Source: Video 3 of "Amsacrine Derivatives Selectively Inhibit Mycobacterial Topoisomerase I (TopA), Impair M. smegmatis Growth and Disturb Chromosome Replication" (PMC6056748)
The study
The authors test amsacrine, a DNA-intercalating topoisomerase inhibitor, and synthetic derivatives of it (XC-1 to XC-4) on mycobacterial topoisomerase I (TopA), on bacterial growth, and on chromosome replication in live Mycobacterium smegmatis.

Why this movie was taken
It is one of a set of time-lapse movies of the same strain under different treatments (the others: 120 µM amsacrine, 120 µM XC-4, and DMSO control). Here the cells are supplied continuously with medium containing 30 µM XC-4 in a microfluidic flow chamber. Strain JH01 carries the DNA polymerase III beta subunit fused to EGFP (DnaN-EGFP, green); a green focus marks a replisome, so foci report ongoing chromosome replication. Grey is the transmitted-light image (DIC according to a related figure legend), showing cell outlines. Single panel, 83 frames. The methods give 10 min between images; no clock is printed, and it is not stated whether every time point is in the file. Scale bar 5 µm.

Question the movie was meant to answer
How do the number per cell and the persistence of DnaN-EGFP foci behave over time in cells growing with 30 µM XC-4?

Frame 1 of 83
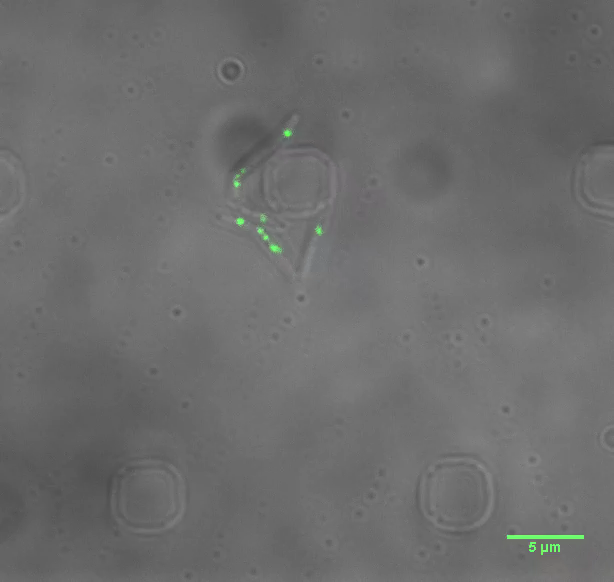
These *Mycobacterium smegmatis* cells are replicating their chromosomes at the start of the record. The small group of rods lies against a pillar of the flow chamber, and nearly every rod that can be made out carries at least one DnaN-EGFP focus. DnaN is the sliding clamp that holds the polymerase on DNA. Clamps concentrate at active forks, so a focus marks a replisome, and its appearance and loss bracket a round of replication. From other work, the two forks of a chromosome stay close together, merging and splitting as one or two foci, and a round takes roughly two hours or more in a cell cycle of about three.

Some foci here are single and compact, while two stretches of cell hold a row of about three. Those rows could be separated sister forks, overlapping rounds or neighbouring cells whose septa are not resolved, so I would not assign foci per cell yet.

Moving forks overwind the DNA ahead, which gyrase counters, while TopA removes excess negative supercoils. XC-4 was made to inhibit TopA, so the test is whether 30 µM makes foci linger, multiply or vanish, and whether growth continues. How long the drug had acted before this frame is not stated, so this is not necessarily an untreated baseline.

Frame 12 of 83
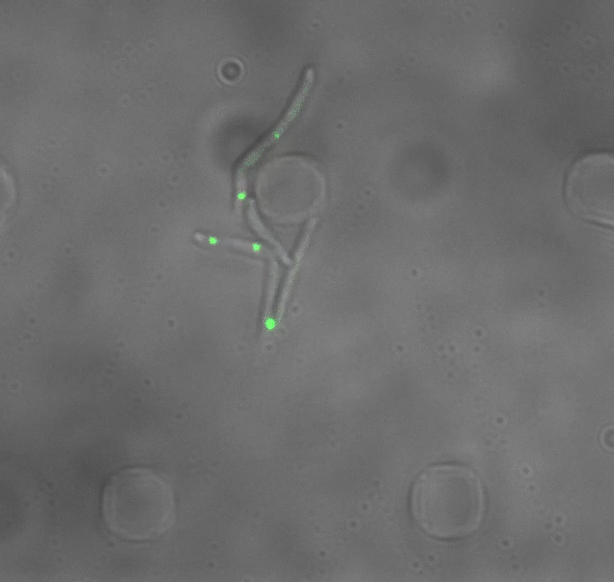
These cells are still growing and completing rounds of replication in 30 µM XC-4. Through most of the interval their foci persist, repeatedly merging and splitting, which suggests that at least some of the earlier rows were sister forks. In the long lower rod both clusters then give way to diffuse DnaN-EGFP, as expected when forks terminate and clamps are released. The upper cell, the pillar-side cell and the one at lower right follow, now showing mostly dispersed signal, with one faint focus left in the upper.

The lower rod stays diffuse for a single image, then reloads: two compact foci near one end and a very bright one near the other. Only in the next image does it bend abruptly into two arms, matching the V-snap by which mycobacterial daughters separate. Its clusters therefore probably sat in two sister compartments that began new rounds before parting, although two well-separated foci in one arm could mean split forks, two chromosomes or an unseen septum. The interval is about 110 minutes if every image was kept, and shows no replication arrest.

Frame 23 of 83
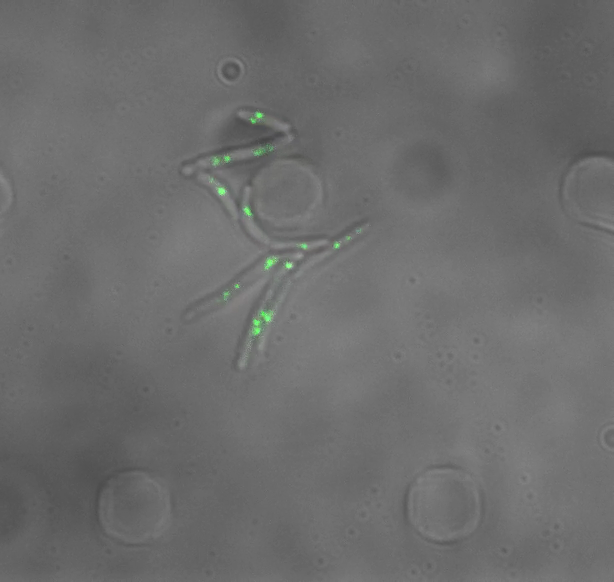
Nearly every cell starts or continues replicating in this interval, so 30 µM XC-4 still permits both initiation and division. The upper rod loses its last focus and keeps dispersed DnaN-EGFP for roughly 50 minutes (at 10 min per image), then assembles three foci along its length. Only afterwards does it snap into two unequal arms, each inheriting foci, so its daughters apparently began new rounds before separating. The lower-right rod also goes from dispersed signal to foci in both halves and then bends progressively, while the cell against the pillar gains a focus in one half and, about 40 minutes later, a second in the other.

The two foci in the lower-left arm each resolve into a pair. That favours two replicating chromosomes, possibly in unseparated sister compartments, over one pair of separated forks. The very bright focus beside it loosens into a cluster, though an adjacent cell confuses the count there.

More foci per rod could be normal fork splitting before division. Extra initiation, as lost TopA activity can cause in *E. coli* (PMC7140829), is possible but cannot be judged without the DMSO cells.

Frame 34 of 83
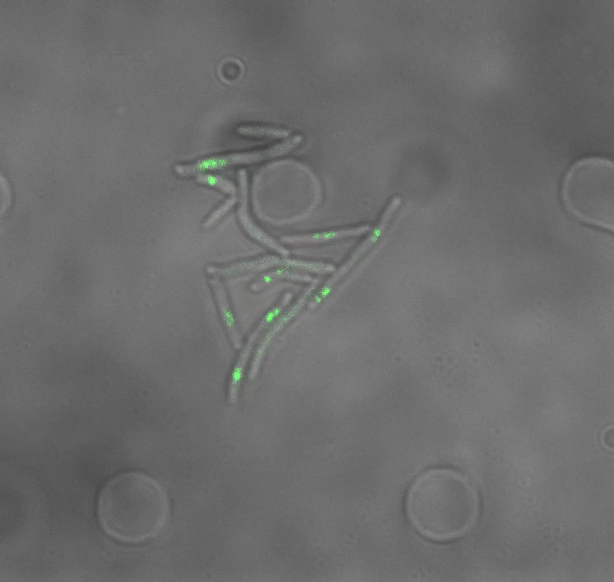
Replication rounds are ending cleanly and new ones starting after a pause, so 30 µM XC-4 is not locking replisomes onto DNA. The lower rod releases its clamps and keeps dispersed DnaN-EGFP for roughly 60 minutes (at 10 min per image), then assembles two widely spaced foci, probably one per prospective daughter. The right-hand rod also disperses its foci and later regains two clusters. The curved pillar cell ends a round that lasted roughly 140 minutes, and has meanwhile hinged away from a sister on its right that goes on replicating.

Sister compartments do not keep the same schedule. The lower-left cell disperses its signal, then gains a focus only at its far end; after V-snapping, that daughter goes on replicating while its longer sister still has none. The cell beneath the upper rod snaps in the same one-sided state. The upper rod's small outer daughter releases its clamps early and is still diffuse about 60 minutes later, while its sister keeps its foci. Mycobacterial daughters are known to be unequal, so this need not be a drug effect.

Focus number rises and falls rather than accumulating, giving no sign of sustained over-initiation.

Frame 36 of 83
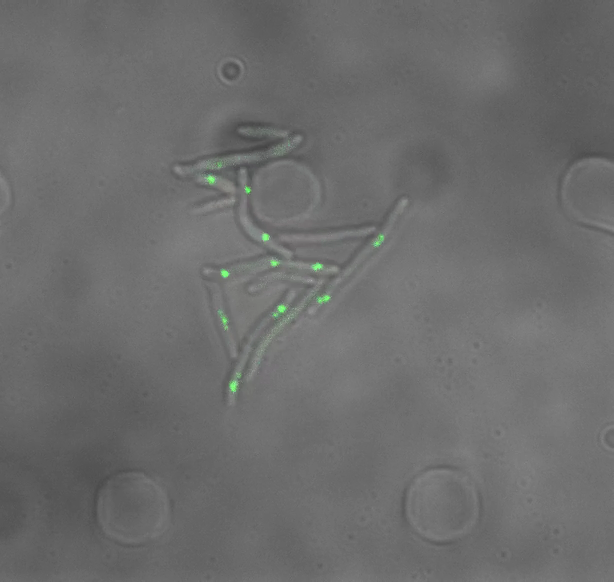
Replication turns over quickly here: some cells release their clamps just as neighbours load new ones, all within about 20 minutes if no images were dropped. The upper rod's bright cluster disperses into diffuse DnaN-EGFP within one image. The rod to the right of the pillar cell and the small cell under the long sister lose their foci more gradually, over two. These look like ordinary terminations, although collapsed forks would also release clamps.

The pillar cell, which had finished its round, assembles two well-separated foci in the same image, one in each half, and both persist. Such spacing at first appearance suits near-simultaneous initiation on two segregated chromosomes better than one pair of splitting forks.

The longer sister that had lagged after V-snapping now gains three compact foci, so its delay was a pause, not a block. Three could mean two chromosomes, one with split forks; extra initiation or an unseen septum remains possible. The long curved rod beneath stays diffuse, so the cells remain unsynchronised.

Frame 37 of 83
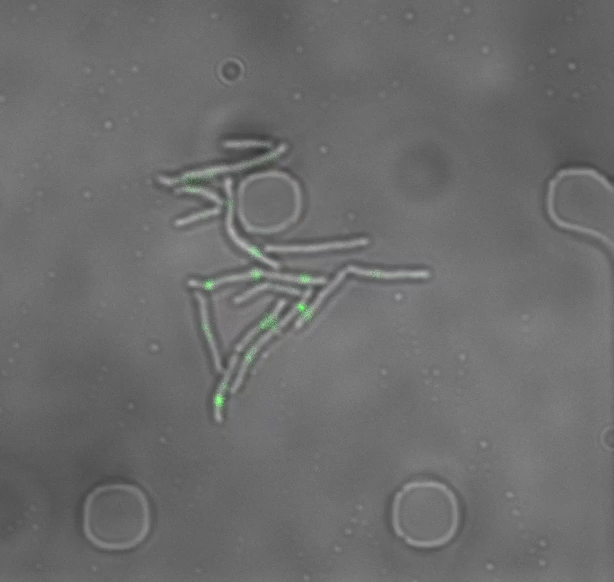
The right-hand rod separates into two daughters by V-snapping, and both were already replicating. It was straight one image earlier and is now sharply bent near its middle, with one DnaN-EGFP cluster in each arm. Its two clusters therefore sat in sister compartments, each probably on its own chromosome, and new rounds were under way before the daughters parted. In other work the snap itself takes milliseconds, as the last outer wall linking the daughters tears.

The long curved rod, diffuse until now, starts replicating: clamps gather in one cluster in its lower half and a bright one near its upper end, beside the right-hand rod's own cluster. As in the pillar cell, this spacing at first appearance suits near-simultaneous initiation on two segregated chromosomes.

Foci look softer and dimmer in every cell because the focal plane shifted, so fading in the pillar cell and upper-left daughter cannot be read as termination. Initiation and division continue in 30 µM XC-4.

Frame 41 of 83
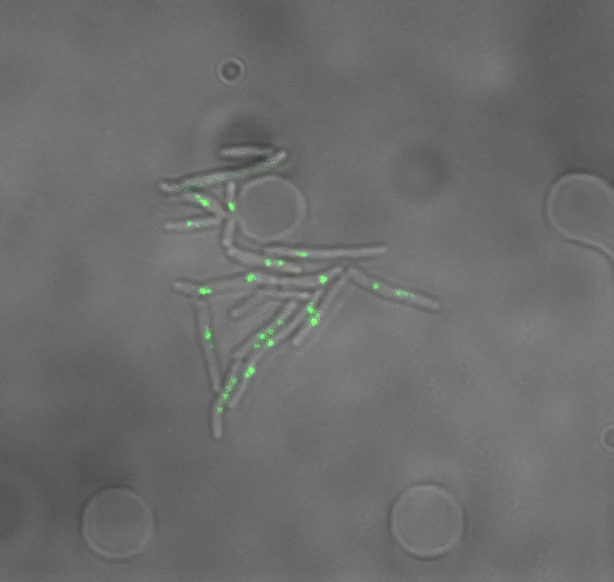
Most of these cells are in mid-replication, and 30 µM XC-4 still allows new rounds to start. With focus regained, the pillar cell has kept both its replisomes, so its fading was optical. Its lower focus then becomes a close pair, as expected when sister forks move apart. The upper-left daughter that was empty after V-snapping now also holds DnaN-EGFP, about 50 minutes after the snap, so sisters again lag rather than fail; both alternate between one focus and two.

The rod right of the pillar cell stays dark for about 50 minutes (at 10 min per image), then assembles one focus away from midcell, ending its pause. The upper rod and the small cell under the long sister remain diffuse.

In two lower rods, compact clusters loosen into rows of roughly three or four weaker spots. One fork pair should give at most two foci, so these could be two chromosomes, clamps left behind moving forks, or overlapping rounds. The curved rod's persistent foci support its initiation. Whether XC-4 favours such loosening needs the DMSO cells.

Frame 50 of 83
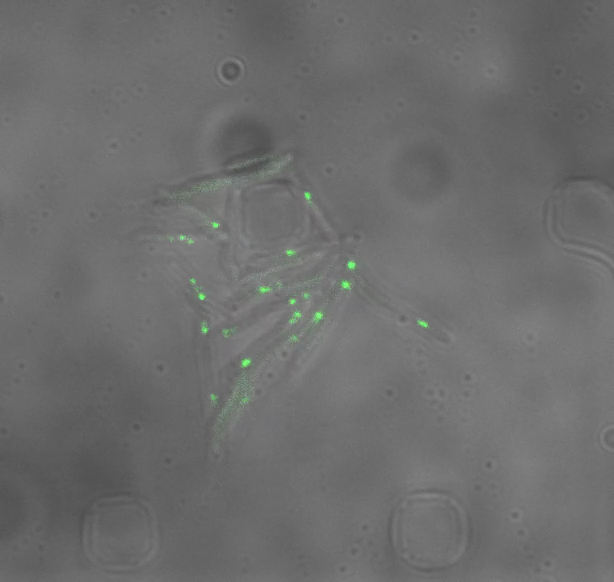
Most cells still finish replication rounds and begin new ones in 30 µM XC-4. The pillar cell times one round: the replisomes it assembled together in both halves last until they disperse together into diffuse DnaN-EGFP in the latest image. That is roughly 140 to 150 minutes (at 10 min per image), supporting two chromosomes replicating in parallel, near the 119 or 149 minutes reported for other *M. smegmatis* reporter strains (PMC6761567).

The rod to its right V-snaps. Its outer half, still empty when the inner half started, loads a focus about 10 minutes later, and one image after that swings up beside the pillar carrying it. Sisters again initiate slightly out of step, and both before parting.

The loose rows in the two lower rods condense, then mostly disperse within about 40 minutes. They look more like late replication than accumulating rounds, and a few compact foci soon return. The small cell under the long sister resumes in both arms.

The upper rod and its small outer daughter are the exception. The rod has stayed diffuse for about 140 minutes, against 50 in its earlier pause, and the daughter for over 200. Initiation may be failing in this family, but two related cells cannot implicate XC-4.

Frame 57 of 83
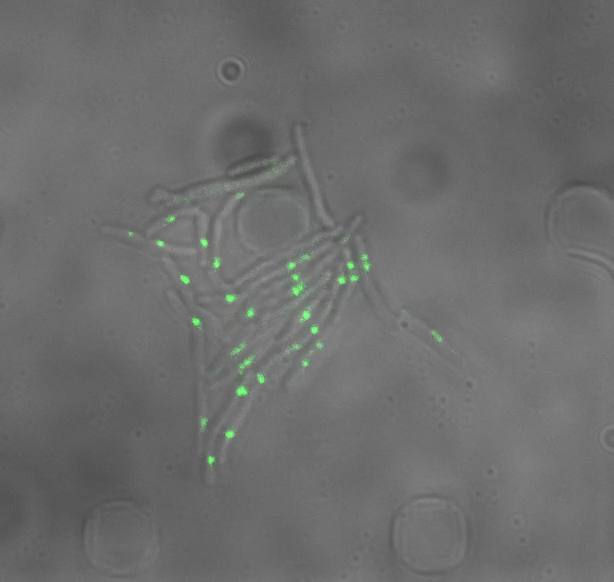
Many of these cells enter new rounds within a few images of each other, so 30 µM XC-4 still permits initiation. Total foci rise sharply, mainly because previously diffuse cells load DnaN. The two lower rods assemble compact foci one after another, while the pillar cell stays diffuse for about 40 minutes (at 10 min per image), then gains one focus in each half, the two about 10 minutes apart. One upper-left daughter does the same and then V-snaps, each arm inheriting a focus.

Where the rods converge right of the pillar, two bright replisomes that had persisted as single spots now resolve into close pairs, best explained by sister forks separating. In the crowded middle, clustered foci could belong to several adjacent cells, so extra initiation cannot be judged.

The daughter that swung up beside the pillar loses its focus in the latest image. It had loaded that focus just before its V-snap, so the round lasted about 140 minutes, the same as the pillar cell's, and ordinary termination is likeliest. The upper rod stays diffuse, now for about 210 minutes, and lengthens by only about a tenth, and its small sister does not lengthen at all, suggesting a stalled pair.

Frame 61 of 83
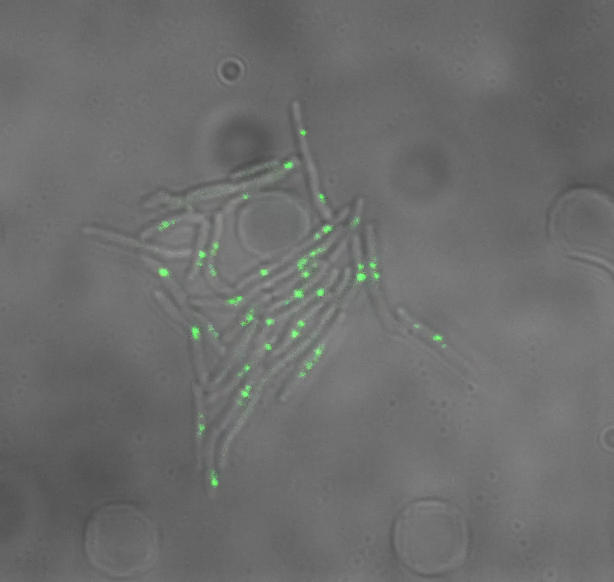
The upper rod was probably paused, not permanently stalled. After roughly 240 minutes of diffuse DnaN-EGFP (at 10 min per image), a bright focus assembles near its pillar-side end and persists, so clamp loading is possible again. Its small sister lies alongside but stays filled with diffuse signal, and the focus first forms beyond that sister's tip, so the upper rod is the likelier owner. The rest of the rod is still diffuse.

The daughter that swung up beside the pillar now gains two widely spaced foci after a pause of about 40 minutes. That suggests two segregated chromosomes and supports termination when it lost its earlier focus. The adjacent rod also switches from diffuse signal to two separated foci, and the upper one then resolves into a pair.

One upper-left cell goes from two foci through a row of three or four spots to diffuse signal, supporting my reading of loosened rows as late replication. The long curved rod also releases its clamps in both halves. With focus recovered after a brief blur, these losses look biological: 30 µM XC-4 still permits termination and initiation.

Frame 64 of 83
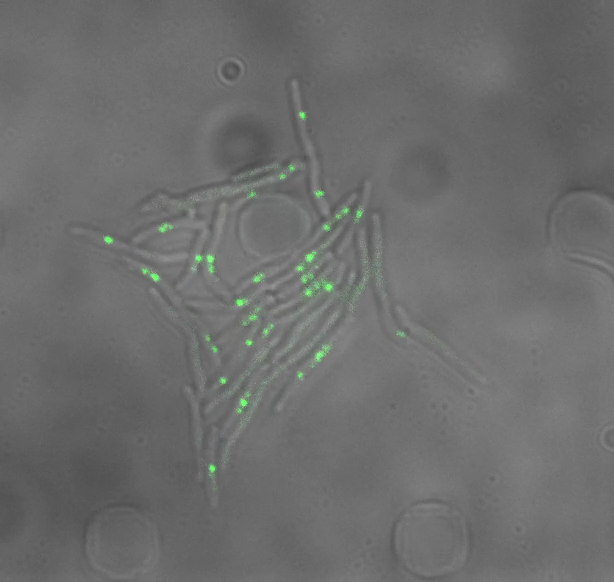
Replication rounds turn over in several cells at once, without foci accumulating, so 30 µM XC-4 still lets forks both finish and restart. In the lower-left rod, both arms release DnaN within about 20 minutes (at 10 min per image), suggesting sister chromosomes finishing nearly in step. Of the two rods whose replisomes had opened into pairs, the outer one disperses first and its neighbour follows through a loosened row, again fitting late replication. Fork collapse could also release clamps.

New rounds start meanwhile. The outermost upper-left cell, previously empty, gains one persistent focus in its outer half only. In the lower group, a diffuse rod appears to assemble two foci, one in each half, though crowding limits tracing.

The upper rod's bright focus becomes a close pair, so whichever overlapping cell owns it is probably moving its forks apart. The daughter that swung up beside the pillar keeps both replisomes while they separate and its tip advances, showing growth continues during replication.

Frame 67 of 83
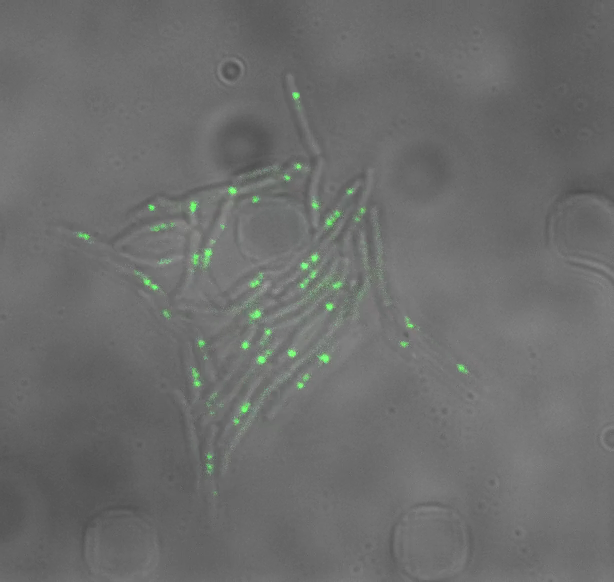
Another wave of initiation raises the total number of foci, mainly because cells that had been diffuse now load DnaN. The long upper rod, which had replisomes only at its pillar-side end, gains three more spaced foci along the rest of its length within one image, and they persist. One sits where a neighbour abuts, so its owner is uncertain. The two ends of this rod therefore resumed about an hour apart, after pauses of roughly 240 and 300 minutes (at 10 min per image), which suggests that it holds several compartments. Its small sister still has none.

The lower-left rod reloads soon after dispersing, first as a pair in its lower arm, then as one focus in the upper about 20 minutes later. The inner half of the outermost upper-left cell also follows its outer half, so sisters again lag rather than fail. At far right, a diffuse rod gains two widely separated foci together, suggesting two chromosomes.

The daughter beside the pillar bends between its replisomes, probably V-snapping with one in each arm. In 30 µM XC-4, even long-paused cells can apparently resume, though crowding still prevents reliable central counts.

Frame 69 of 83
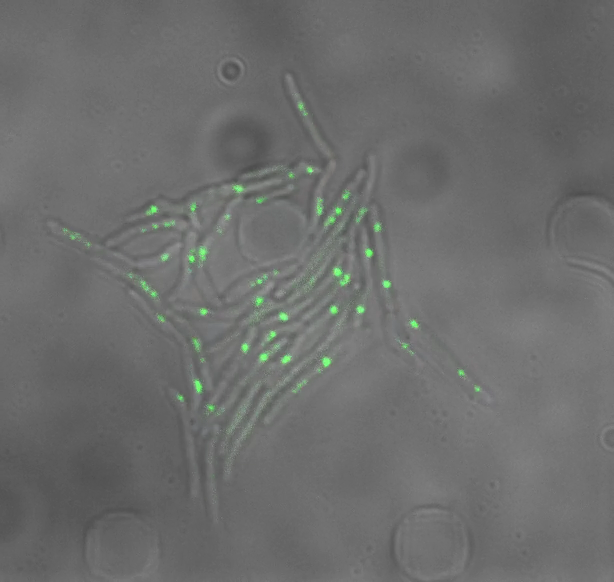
Replication switches over between neighbours here: several rods finish while others load DnaN, so 30 µM XC-4 still leaves both steps working. Two adjacent rods in the middle, each with a close pair of foci, go diffuse together within one image (10 min if none were dropped). In the lowest group, one rod loosens its clusters before dispersing, while its neighbour's pair simply vanishes. Foci nearby stay bright, so these losses are not a focus effect; termination is likeliest, though fork collapse would look similar.

At the right edge, the inner of two diffuse rods assembles two widely spaced foci, and the outer does so about one image later. As in the pillar cell, this suggests initiation on two segregated chromosomes per rod.

In the far-right rod that had just started, one of the two foci resolves into a pair, fitting early fork separation. The daughter beside the pillar bends further between its replisomes, strengthening the V-snap reading. Foci are replaced rather than accumulated.

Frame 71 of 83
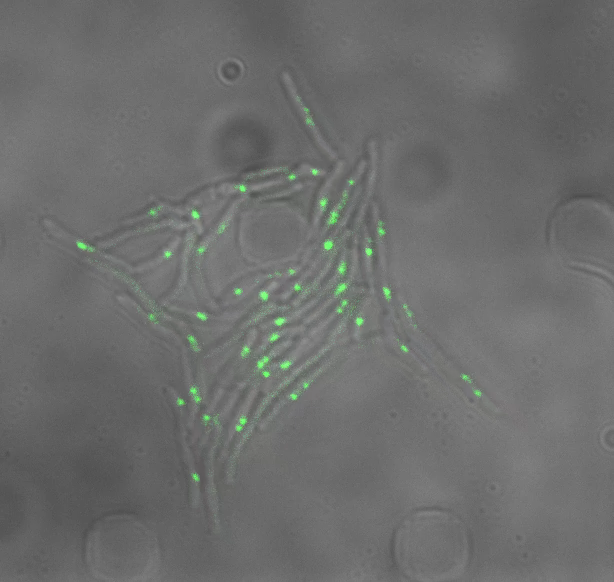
Loading and release of DnaN continue side by side in 30 µM XC-4. One of the two middle rods that dispersed together now regains a bright focus and a weaker, well-separated one, after a pause of only about 20 minutes (at 10 min per image). In the lowest group, a diffuse rod assembles a close pair, and the lower-left rod adds a persistent focus in its lower half. Near the pillar's left and lower-left sides, meanwhile, upper-left cells lose several foci to diffuse signal. One, lying just under the outermost cell, disperses through a loosened row after carrying foci for roughly 130 minutes, a full round, so late replication fits.

The outermost upper-left cell becomes kinked between its halves, probably a V-snap, and keeps a replisome in each arm. Its outer half complicates my reading of loosened rows, because there a row condenses into one bright focus. That could be termination with rapid reinitiation, or scattered clamps regrouping, so loosening alone does not reliably mark late replication.

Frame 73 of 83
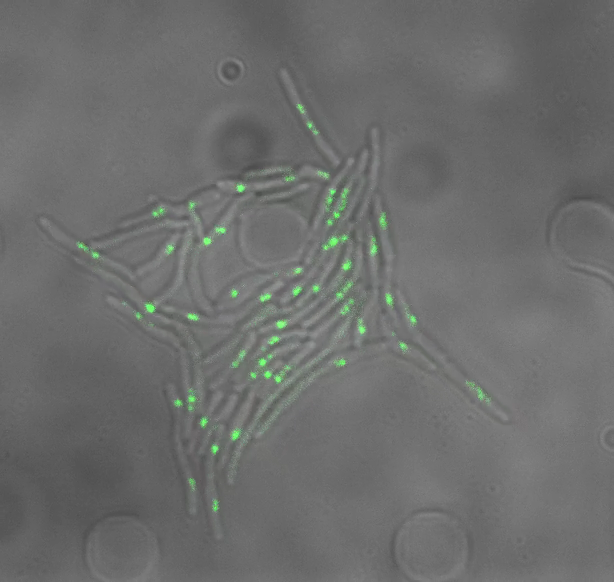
Sister compartments in one rod swap states: one half releases DnaN while the other loads it, so 30 µM XC-4 still permits both steps side by side. In the outermost curved rod below the crowded middle, the lower pair disperses within one image (10 min if none were dropped), just as a bright focus assembles near the other end and then persists. As at earlier divisions, sisters run out of step, assuming both halves belong to one rod.

The lowest rod goes from diffuse signal to two widely spaced foci in the latest image, again suggesting initiation on two segregated chromosomes. A diffuse upper-left cell likewise gains one very bright focus, while the lower-left rod's upper cluster fades away.

In the outermost upper-left cell, the condensed focus now opens into a pair. That fits fresh forks separating after reinitiation, but regrouped old forks could also split. Sharper focus may exaggerate the brightening left of the pillar. Several outer tips keep advancing, so growth continues.

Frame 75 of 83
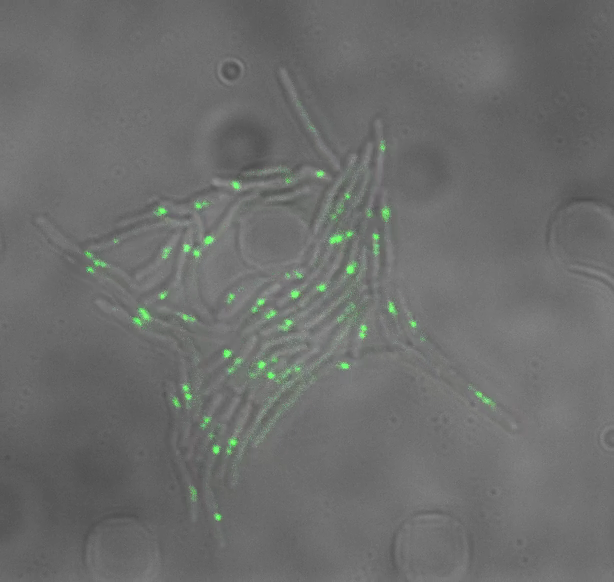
Several diffuse rods load DnaN while others release it, so initiation and termination still run side by side in 30 µM XC-4. The clearest start is in the middle group, where a rod filled with dispersed signal assembles two well-separated foci in one image (10 min if none were dropped). Both persist, suggesting two segregated chromosomes initiating together. The tall rod right of the pillar seems less synchronous: its inner focus comes first, then one near its advancing tip. Left of the pillar, a diffuse rod also gains foci toward both ends.

Meanwhile, the isolated rod projecting above the pillar draws its two clusters together, then disperses them. Rods along the pillar's right side fade through loosened rows, as late replication predicts.

In the far-right rod, however, a loose cluster becomes compact and then opens into a row again within about 20 minutes, so loosening is reversible and cannot by itself date a round.

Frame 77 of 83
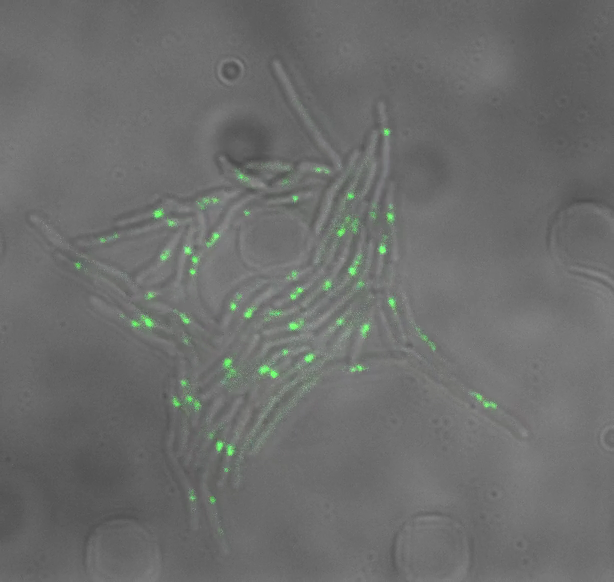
Cells keep dividing, growing and turning over replisomes in 30 µM XC-4. Above the pillar, part of the once-paused upper rod abruptly folds in two within one image (10 min if none were dropped), its outer arm swinging away from the line of the rod. Each arm keeps a DnaN-EGFP focus, so this is probably a V-snap with replication under way, and it shows that a rod diffuse for four to five hours has regained division as well as clamp loading. Its small sister beside it stays diffuse and unchanged in size. The isolated rod nearby stays diffuse yet lengthens, so growth does not require active forks.

In the outermost upper-left cell, the row of foci disperses within one image; the remaining focus seems to belong to its neighbour. Its outer half had loaded DnaN roughly two hours earlier, so the condensation I suggested could be rapid reinitiation was more likely clamps regrouping within one round.

Elsewhere, a persistent focus below the crowd opens into a pair, as sister forks would, while a weak spot there condenses. Single foci appear beside the pillar in the latest image, but need to persist to count as initiations. The long diffuse lower rods remain paused.

